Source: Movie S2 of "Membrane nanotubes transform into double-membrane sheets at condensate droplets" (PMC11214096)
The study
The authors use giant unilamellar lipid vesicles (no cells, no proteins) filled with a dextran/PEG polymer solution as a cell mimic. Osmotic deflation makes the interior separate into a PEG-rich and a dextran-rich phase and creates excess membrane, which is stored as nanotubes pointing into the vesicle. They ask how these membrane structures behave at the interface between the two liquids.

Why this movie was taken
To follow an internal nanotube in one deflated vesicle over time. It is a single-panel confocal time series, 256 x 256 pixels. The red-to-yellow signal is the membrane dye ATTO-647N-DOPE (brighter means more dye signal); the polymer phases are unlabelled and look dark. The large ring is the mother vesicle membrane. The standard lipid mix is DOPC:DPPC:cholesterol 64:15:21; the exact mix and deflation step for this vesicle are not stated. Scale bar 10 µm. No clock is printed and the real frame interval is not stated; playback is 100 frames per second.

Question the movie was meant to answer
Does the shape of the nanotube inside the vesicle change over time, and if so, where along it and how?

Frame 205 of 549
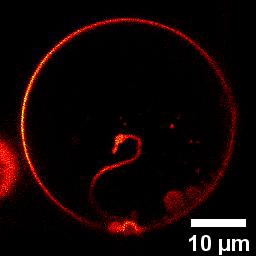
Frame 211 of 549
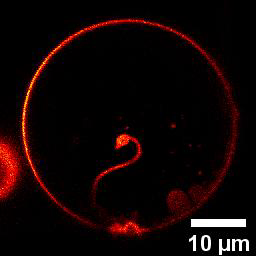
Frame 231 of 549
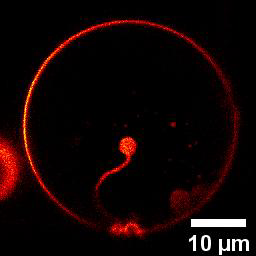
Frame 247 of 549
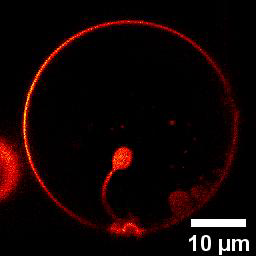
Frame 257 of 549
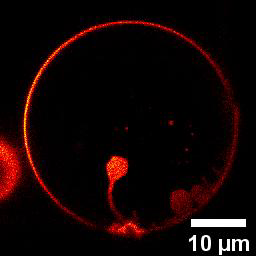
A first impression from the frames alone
Conversion speed may be set per junction, not by sheet size or remaining tube. Seen: while the patch has tube on both sides (205-211), the distal stub and the loop side each lose roughly 2 µm or slightly less in about six frames. Later a single junction removes about 0.3 µm per frame while the sheet grows to several micrometres and the tube falls from tens of micrometres to about 1 µm. Inference: similar speed per junction despite these changes points to a local limit at the neck (flattening, lumen drainage or local interface wetting). Drag on the whole sheet or tube should change with their size. The brief faster contraction at 197-201 would also fit two active junctions. Bending and the uncertain neck position limit precision.

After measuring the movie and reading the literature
One membrane tube flattens at nearly steady speed
In one recorded event, a thin membrane tube inside an artificial vesicle was used up at nearly the same speed while it turned into a flat disc, but other tube-disc junctions ran slower or stood still, so the speed is not a fixed property of the junction.

The first reader proposed that each junction between membrane tube and flat disc converts at a set speed, whatever the size of the disc or length of tube left. Two of the tests this needs came out against it. While two junctions are active in S2, the short stub is consumed more slowly (about 0.24 µm per frame) than the loop (0.34-0.38) in 14 of 14 usable settings, though neck position in so short a stub is uncertain. And speed is not shared between junctions: in S3 the main disc runs at 0.07-0.145 µm per frame, while a small disc on its own tube hardly grows for about 300 frames. At onset in S2 the tube is lost at up to three times the later rate, not twice.

What survives is narrower and rests on one event. Through frames 212-278 of S2 the tube shortens almost linearly, 0.334 µm per frame, while tube length falls 14-fold and disc radius grows from 1.4 to 2.5 µm. End speed is 0.91 of start speed (0.78-1.07). Twelve retracings keep the mean at 0.332-0.337 but put the ratio at 0.77-0.93, depending on where the hidden base is placed. Disc area, which does not use the base, grows at the same rate in both halves. Shorter windows wander between 0.28 and 0.40.

The cause is untested. Drag on the disc alone, or resistance along the tube alone, fits clearly worse than a constant speed. A mixture that is mostly local to the junction fits best, yet a mixture with no local part, 80% disc drag and 20% tube drag, fits almost equally well. The paper's energy curves are also not straight, so the driving force may itself change. I give local resistance about 40%. Drainage of the lumen, flattening and wetting cannot be separated. Area balance implies an effective tube radius near 0.2 µm, thicker than the tabulated diameter of about 100 nm, so some membrane may also arrive from the mother vesicle.

The source paper describes the conversion, notes variable durations including discs that stop growing, and plots disc diameter over time for two vesicles, neither of them this one (Fig. S6). I found no tube-length record or speed law there, nor in the searches. The nearest idea is a model of the endoplasmic reticulum that assumes constant junction mobility. A real test needs several vesicles with known viscosity and tension.

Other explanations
1. Compensating drag, about 35%: falling tube drag offsets rising disc drag. For: an 80:20 disc:tube mixture fits as well as local resistance, and the disc moves faster as the tube shortens. Against: only a narrow range of mixtures works; 60:40 and 90:10 without a local term fit clearly worse.
2. Changing driving force balanced by changing resistance, about 15%. For: nonlinear energy against sheet fraction (Fig. 5A-C); Fig. S6a diameter, read by eye, rises roughly linearly, meaning accelerating area, and S3 area growth rises from 0.037 to 0.081 µm²/frame before falling to 0.020. Against: S2 area growth is steady. No direct force measurement.
3. Membrane supplied through the tube from the mother vesicle, or projection and focus effects on a curved interface, together about 10%. For: effective tube radius 0.19-0.21 µm exceeds the tabulated diameter near 100 nm; Fig. 1 says tubes and sheets are only partly visible in one xy scan of the curved interface; drift at onset. Against: tube FWHM 0.63-0.74 µm is above the mother-ring 0.45 µm, fitting a thick tube; area per length is constant.
4. Same speed at every junction, as first stated: came out against. The stub test is weak because the neck position in a 2 µm stub is uncertain.

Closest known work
PMC11214096 (source, opened): the same transformation, disc diameter against time (Fig. S6) and static energies (Fig. 5). Left as new: one traced record of steady tube loss in S2 and its insensitivity to disc size and tube length.
PMC11494354 (opened by keyword): ER liquid-network model with tension-driven shrinking and constant junction mobility. Same idea of local resistance at a junction; differs because mobility is assumed and there is no tube-to-sheet conversion.
PMC9965763 (opened by keyword): review that mentions tube-to-sheet growth from tube ends; no rates found.
PMC6465328 (opened by keyword): PEG/dextran vesicle review; no tube-to-sheet rates found.
PMC3211838 (abstract opening only): mechanics of nanotube-bilayer junctions.

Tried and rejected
Speed as 1/disc radius or 1/(tube length + 5 µm) fits worse than constant; local-plus-drag mixtures do not separate local from compensating drag. No duplicate or spliced frames in S2. Rim blur does not create the linear area growth. Power law for disc diameter: exponent 0.36 from an uncertain time origin, not used. The first tracer shortcut the loop before onset; retraced in a check, where 161-180 still shortcut. S3 traces before frame 475 attach wrongly. S3 small-disc outlines include a variable piece of tube. S4 tracking jumped between discs.

